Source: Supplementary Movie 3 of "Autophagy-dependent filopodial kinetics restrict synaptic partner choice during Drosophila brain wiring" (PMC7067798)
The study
The authors remove or raise autophagy in Drosophila photoreceptors and examine axon terminals, synapses, partner neurons and vision. Intact developing fly brains are kept in culture and filmed by two-photon microscopy.

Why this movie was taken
To compare R7 photoreceptor axon terminals and their filopodia between genotypes at P+60% (60% of pupal development), during synapse formation. Sparse R7 cells express the membrane marker CD4-tdGFP; the orange is a display colour in a 3D rendering. A title card comes first. The last frame is labelled 'atg6, GMR>Atg6': atg6 mutant photoreceptors with Atg6 expressed by a photoreceptor driver, which raises autophagy above normal. The matching experiment also has control, atg7 mutant and atg6 mutant (both lacking autophagy); these are probably shown one after another, but order and layout are not confirmed. Each recording covers about 1 h; the printed clock, probably min:s, reads 59:00 in the last frame. Scale bar 3 µm.

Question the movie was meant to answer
How do the filopodia on R7 terminals behave over an hour, and does this differ with the level of autophagy?

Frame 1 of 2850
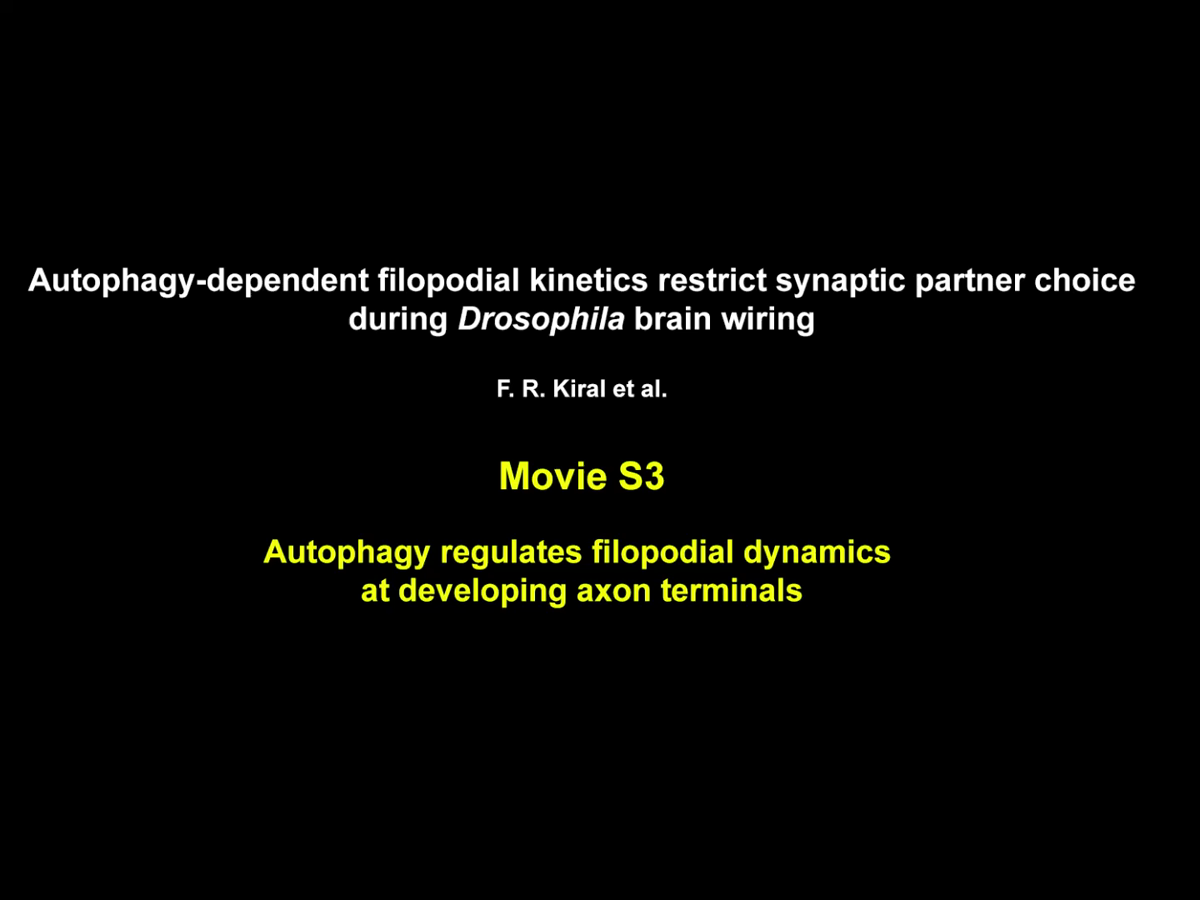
R7 photoreceptors, the UV-sensing cells of the fly eye, send axons into the medulla of the brain, where each ends in a terminal that by P+60% has reached its target layer and is forming synapses, chiefly onto Dm8 amacrine neurons. The terminal samples possible partners with thin actin-based filopodia. Earlier live imaging showed that most last only minutes, while one or two at a time develop a bulbous tip, persist longer and are thought to become synaptic contacts, stabilised by seeding proteins such as Syd-1 and Liprin-α.

Autophagy could set how long these contacts last by degrading material in the terminal, possibly the seeding proteins themselves. Atg6 (Beclin-1) acts with the lipid kinase Vps34 to start autophagosomes, and Atg7 is needed to attach Atg8 to their membranes, so losing either blocks the pathway; driving Atg6 in photoreceptors raises it. If autophagy limits contacts, its loss should leave more long-lived filopodia and its excess fewer. CD4-tdGFP outlines membrane, so it can show filopodia extend, persist or retract, but not autophagosomes or synapses directly.

No R7 terminal is visible yet: this frame is a title card stating the authors' conclusion that autophagy regulates filopodial dynamics, which the recordings still have to show.

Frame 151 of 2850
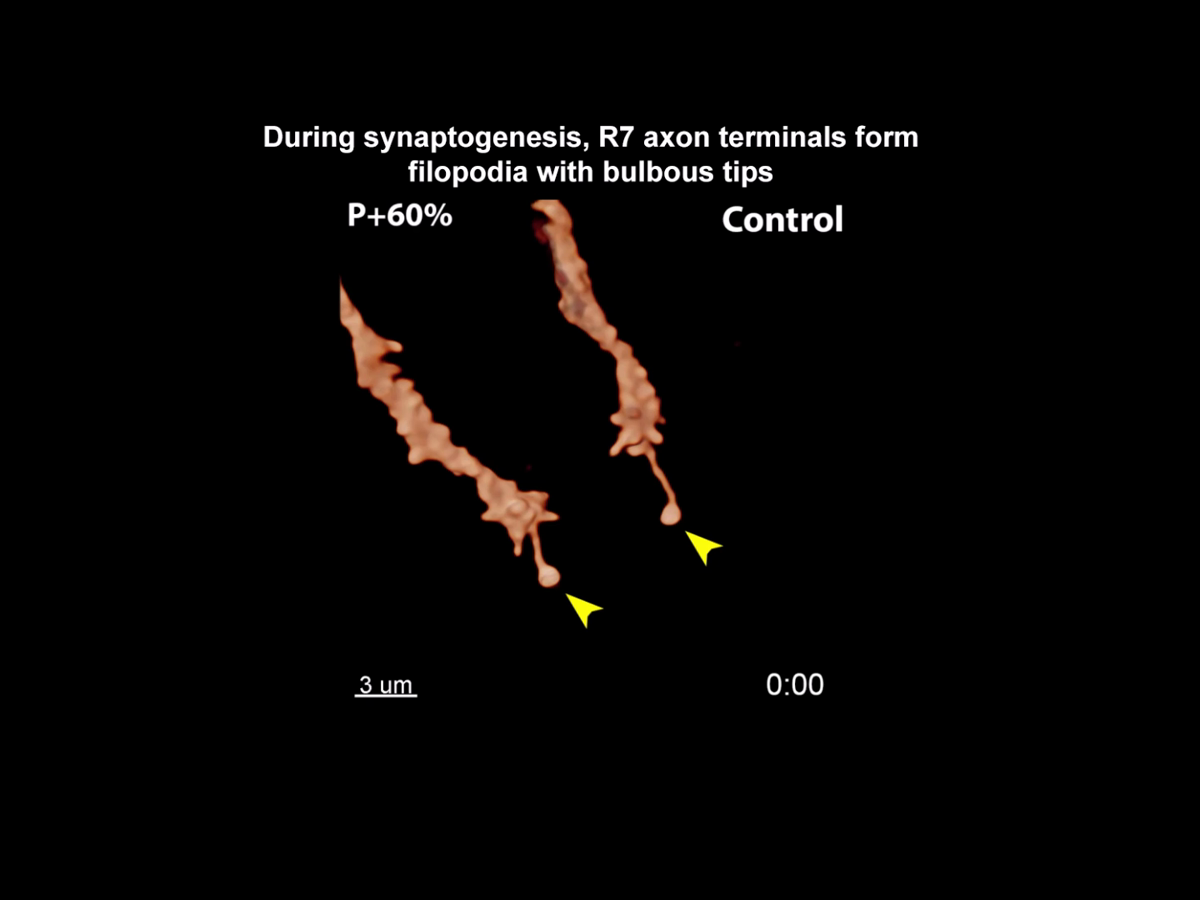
With normal autophagy, each R7 terminal at P+60% has committed to one prominent candidate contact while keeping other protrusions small. The recording opens on two control axons whose terminals flare at the end into a knobbly swelling with several short spikes, mostly under a micrometre or so. From each terminal a single thin filopodium reaches about 3 µm beyond the swelling and ends in a bulb roughly 1 µm across, much wider than its shaft.

One bulb per terminal fits the idea from earlier work that synaptic seeding proteins are scarce: a filopodium that captures them is stabilised and leaves too little for its neighbours, so contacts mature one or two at a time. The bulb probably holds the cytoplasm and seeding material that a thin filopodium lacks, although CD4-tdGFP shows only its membrane. The clock reads 0:00, so the age and lifetime of these bulbs are still unknown; the control hour must show whether they outlast the small spikes.

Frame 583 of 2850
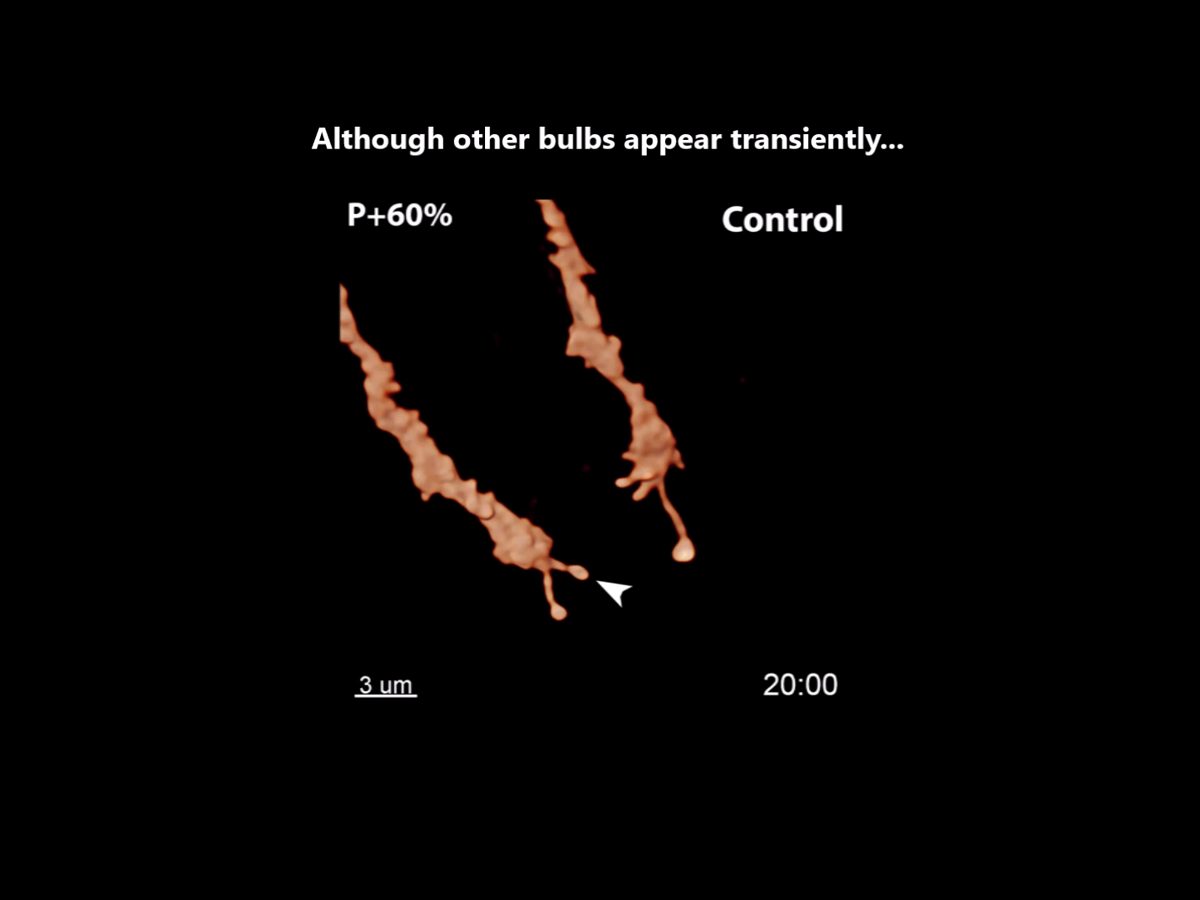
The control terminals hold on to their first bulbous filopodia while remodelling almost everything else. Both bulbs are present in every minute up to 20, on shafts of roughly constant length, whereas the short spikes around them change number and position within minutes. The same cytoplasm therefore supports two kinds of protrusion: exploratory ones, probably driven by rapid actin turnover, and one held in place, perhaps by seeding proteins or adhesion to a partner.

One terminal now tests a second candidate, just after its first bulb shrinks. The older bulb stays about 1.0 µm wide to 16 minutes; at 17 its shaft looks swollen, or is overlain by another process, and from 18 the bulb is only about 0.65 µm. A side filopodium out since about 6 minutes, still thin at 18, turns blunt at 19 and bulbous at 20. This order fits material passing from one to the other, but a single episode could be coincidence. The neighbouring terminal keeps one prominent bulb; a swelling that sat on its shaft from about 3 minutes is gone by 19 as the bulb elongates, and probably merged with it. The caption calls extra bulbs transient, but the new one has not yet been seen to disappear.

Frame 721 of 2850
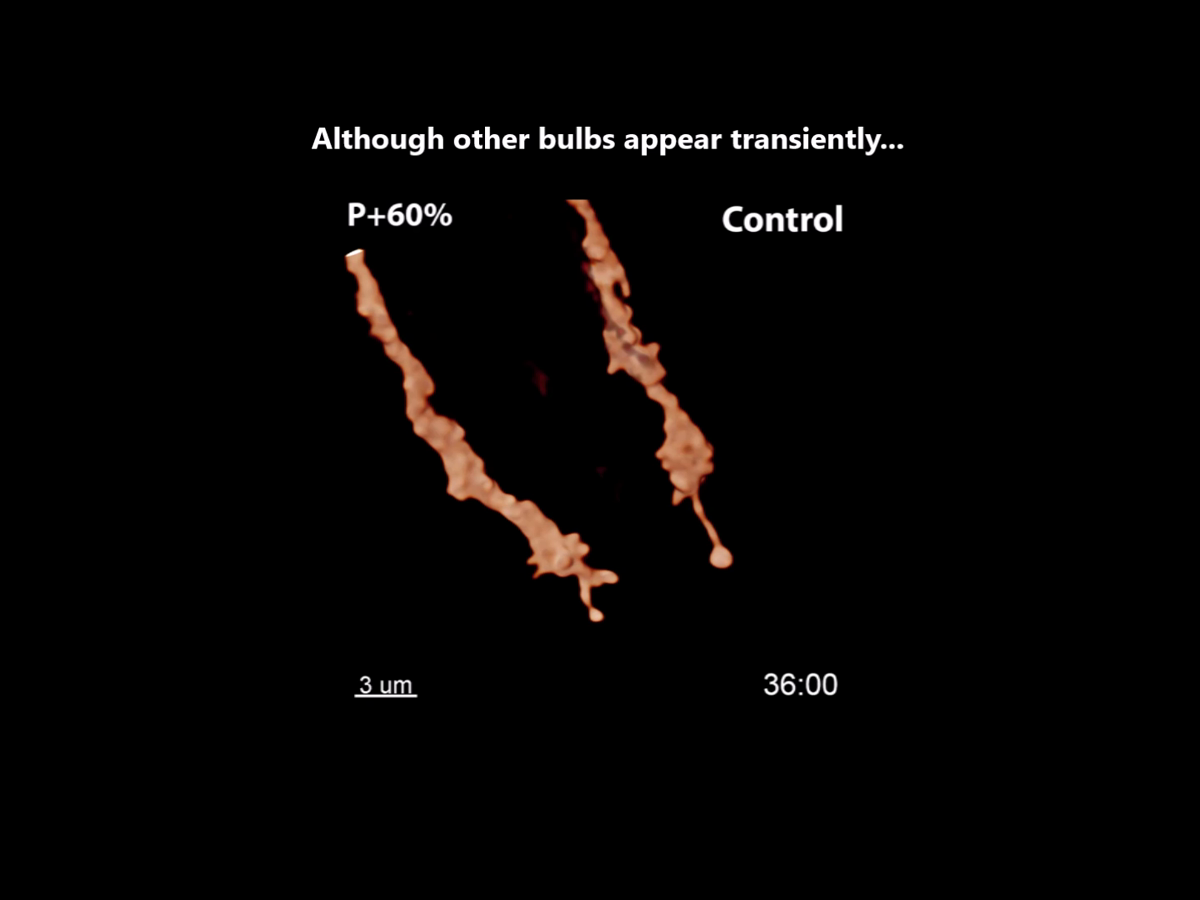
The control terminals keep their original contacts, and the newer rival on one of them has so far lasted about as long as it has been watched. Its bulb is still rounded at 36 minutes, 16 minutes after it formed, although a blunt process sprouts at its base from about 33 minutes and hides much of its stalk, so the pair looks like one short, irregular branch. An extra bulb can therefore be held for longer than a usual exploratory trial. The older bulb beside it neither recovers nor shrinks further, staying near 0.65 to 0.7 µm, so two bulbs coexist at steady size on this terminal and a continuing trade of material between them gets no support.

The neighbouring terminal extends a second thin filopodium by 28 minutes, which shortens by 33 and is only a stub by 36, without forming a lasting bulb. Another, from farther up the axon, is prominent at 31 and largely withdrawn by 33. Such rapid extension and withdrawal probably reflects actin turnover without capture of seeding proteins or a partner. That terminal's large bulb has now persisted for 36 minutes, many times longer than those trials.

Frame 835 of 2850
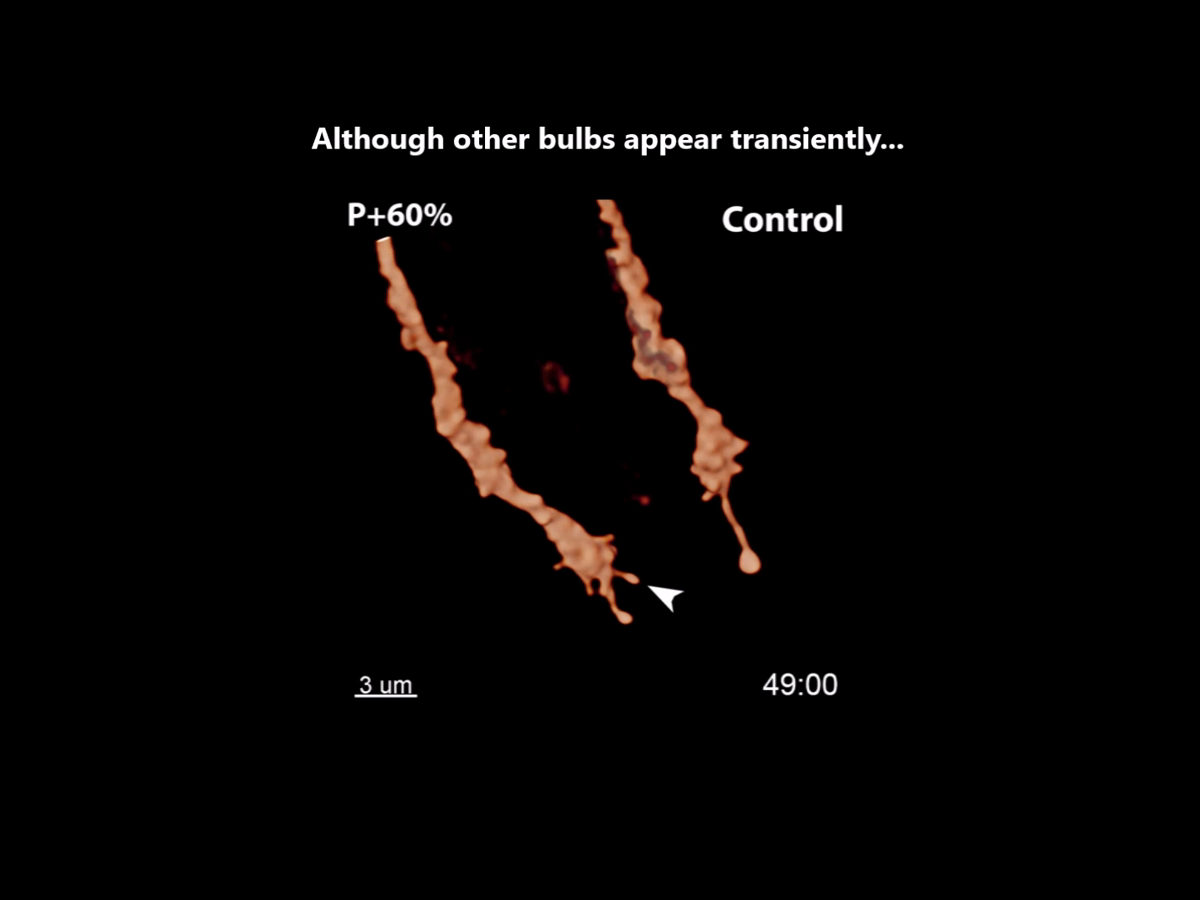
The control terminals still sustain their original contacts, while one loses its second bulb and then tries again from nearly the same place. The rival is still rounded at 37 minutes and only a fine process at 38, so a bulb held for about 18 minutes collapses within about a minute. Blunter processes come and go beside it, notably at 41 and 45. By 46 the fine process has a slightly rounded tip again, and at 49 it is the bulb marked by the arrowhead. This may be the old filopodium re-forming its bulb or a new one arising beside it; either way, losing a bulb does not silence that site.

Actin assembly can probably rebuild the protrusion within minutes, while keeping a bulb needs something scarcer, perhaps seeding proteins or partner adhesion. The older bulb stays near 0.65 µm both when its rival collapses and when it returns, which is not what a simple exchange of material between them would predict. The neighbouring terminal's bulb has held on a shaft of similar length for 49 minutes, while small spikes keep changing around both terminals.

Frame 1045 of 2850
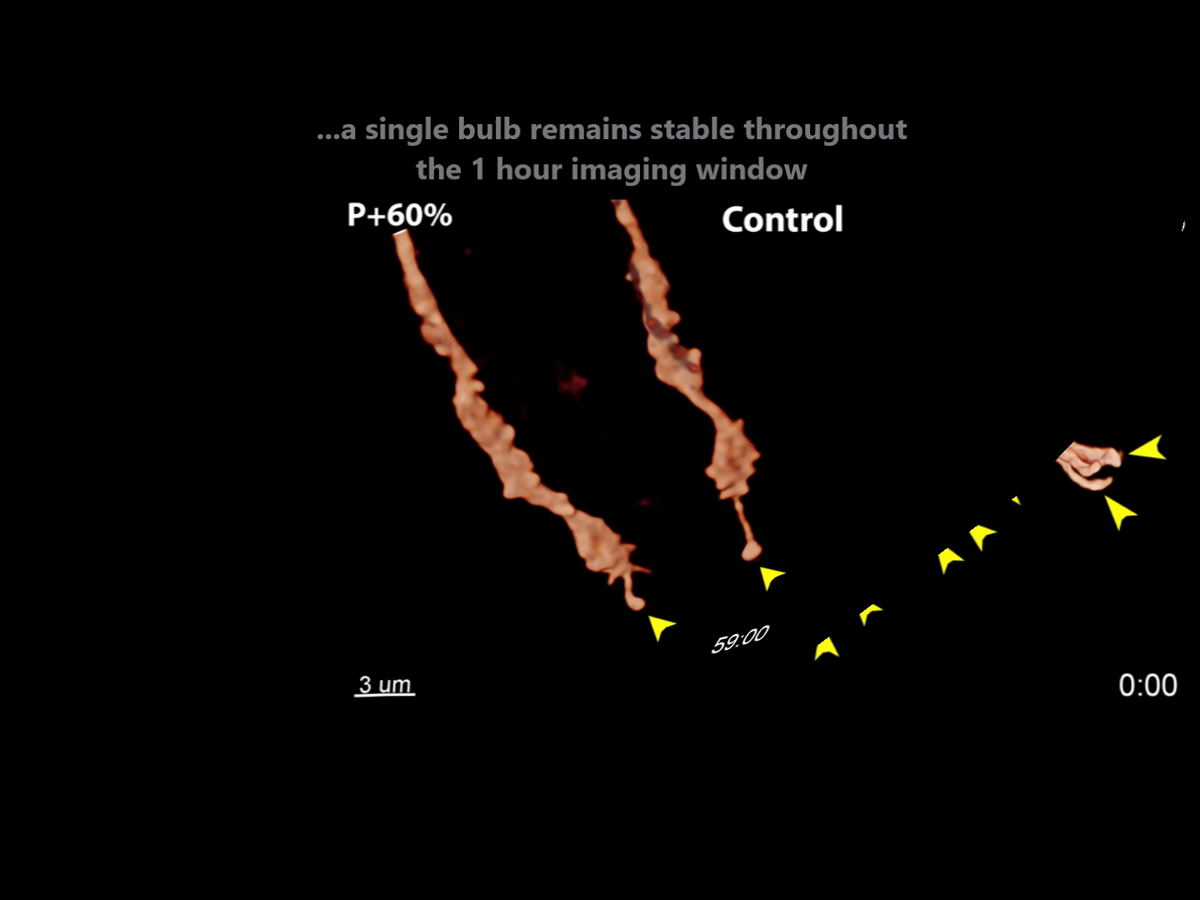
The control terminals finish the hour with the same two contacts they began with, one bulbous filopodium each, while the renewed rival fails again. Its side process still has a rounded tip at 53 minutes but by 56 is a thin spike without a bulb, so this second attempt lasted about 10 minutes, shorter than the first. Two failures at nearly the same place suggest that the terminal readily rebuilds a protrusion there but cannot keep the bulb, probably because seeding proteins or partner adhesion stay with the older filopodium.

Both original bulbs were present at 0 and 59 minutes, so their lifetimes are at least an hour and their true ends are unseen. One of them ends at about two-thirds of its starting width, so a contact can lose bulb volume and still be kept. Normal autophagy thus accompanies one lasting contact per terminal, though two terminals cannot show that autophagy causes it. A second recording is entering at 0:00, with two arrowheads already at the filopodial tips of its first terminal; its genotype is not yet readable. The test is whether more than one bulb persists there.

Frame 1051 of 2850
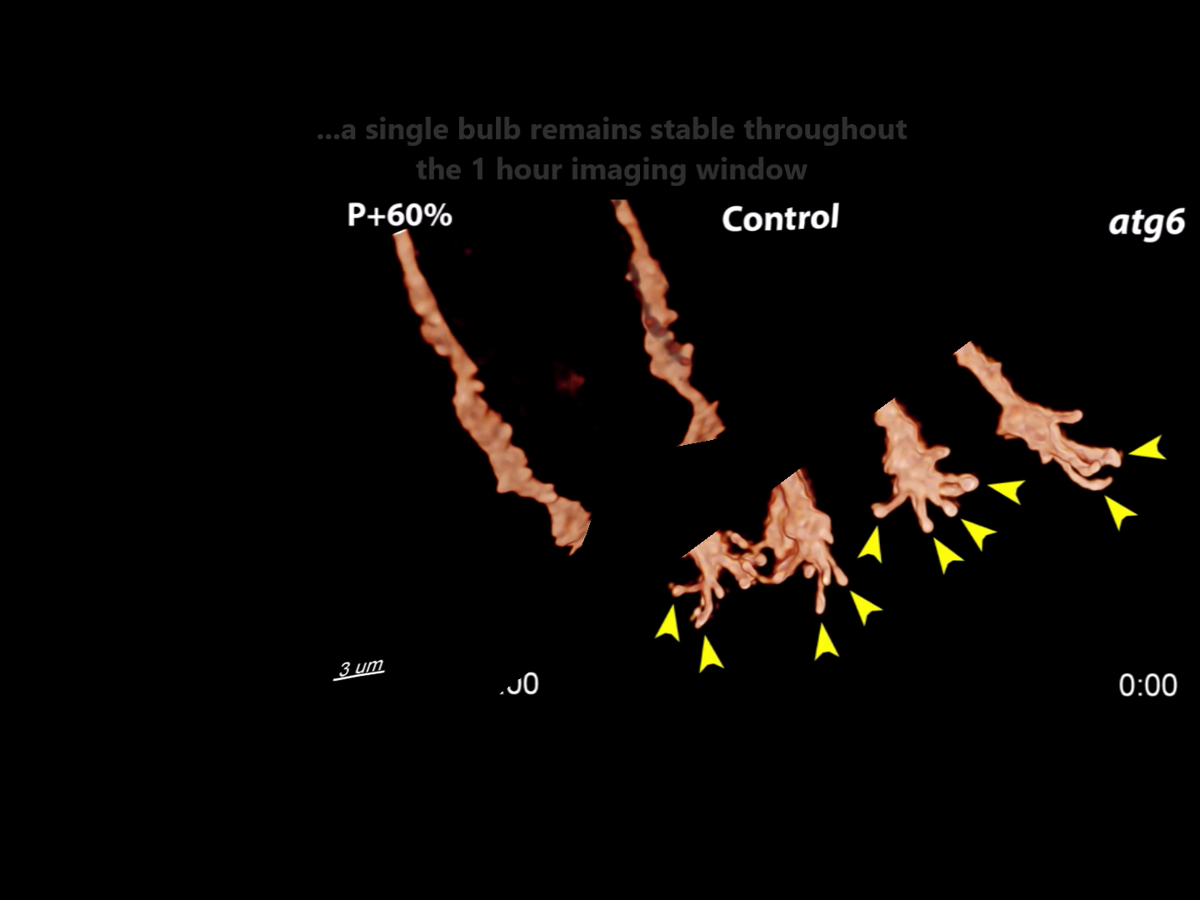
R7 terminals without Atg6 enter the recording holding several candidate contacts each, where control terminals kept one. The label now reads atg6, so these photoreceptors should be unable to start autophagosomes normally. Four terminals are coming into view at 0:00: one spreads at least four blunt or bulb-tipped filopodia like fingers, and the other three have two marked tips each, with further unmarked processes between them.

If autophagy normally removes seeding proteins or other stabilising material, its loss could leave enough for several filopodia to mature at once, relaxing the competition inferred in controls. Extra bulbs could instead reflect more frequent initiation or slower actin turnover. A single time point shows number, not lifetime, so the coming hour must show whether these bulbs persist together. The two terminals that seem to touch may blur which filopodia belong to which.

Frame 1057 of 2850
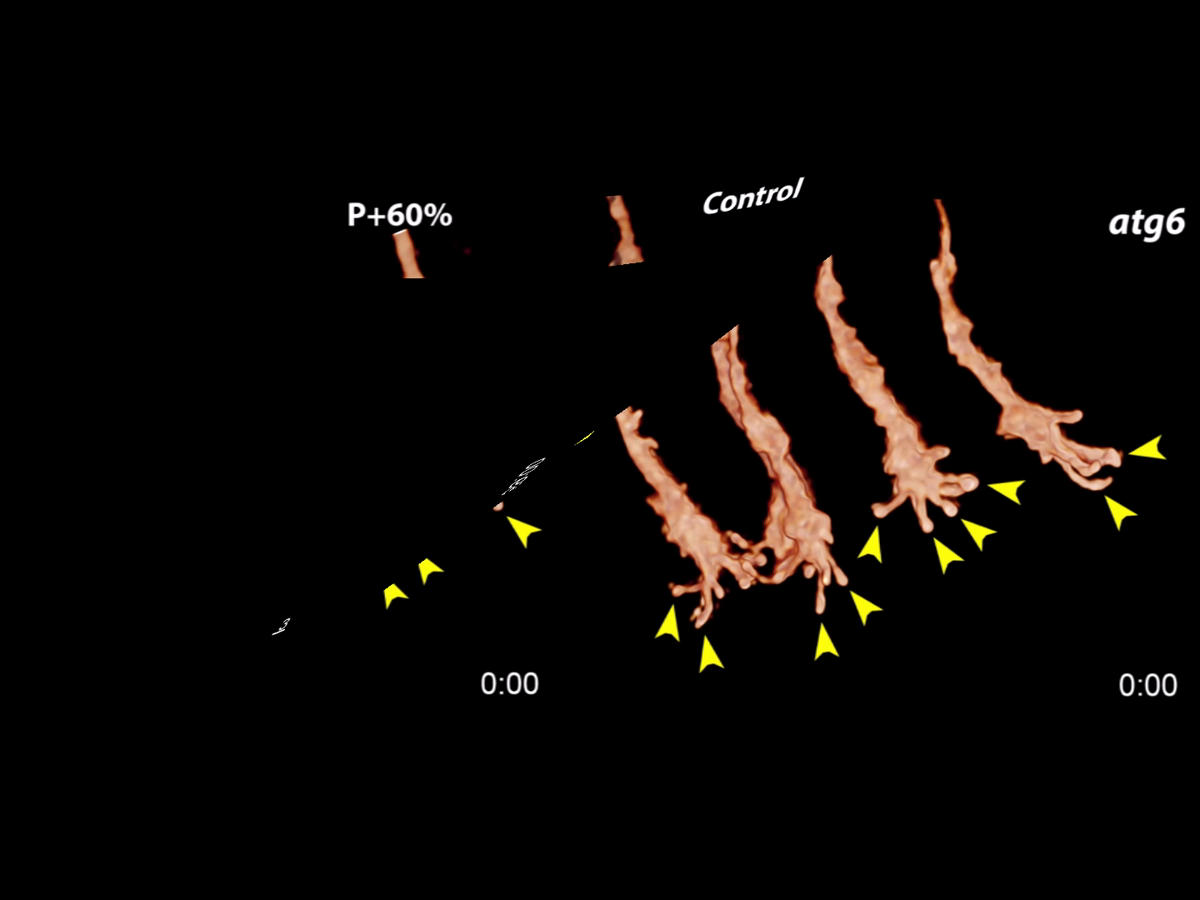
R7 axons without Atg6 have still grown and stopped in orderly fashion, so what sets them apart from controls at this moment lies in the filopodia at their ends. No biological time has passed, as the clock still reads 0:00, but the four axons are now exposed along their length. Each descends as a largely unbranched, knobbly shaft much like the controls and widens into a terminal, with its multiple long or bulb-tipped filopodia concentrated there. This argues against a gross failure of axon growth or health, and suggests that autophagy acts more locally or later, when terminals choose which contacts to keep.

One shaft carries a lengthwise groove, which could be a fold or two axons lying together; if two, its filopodia would be shared between cells and its count per terminal overstated. The neighbouring single shafts also bear several marked tips, so the excess does not rest on that terminal. Whether those tips persist remains untested.

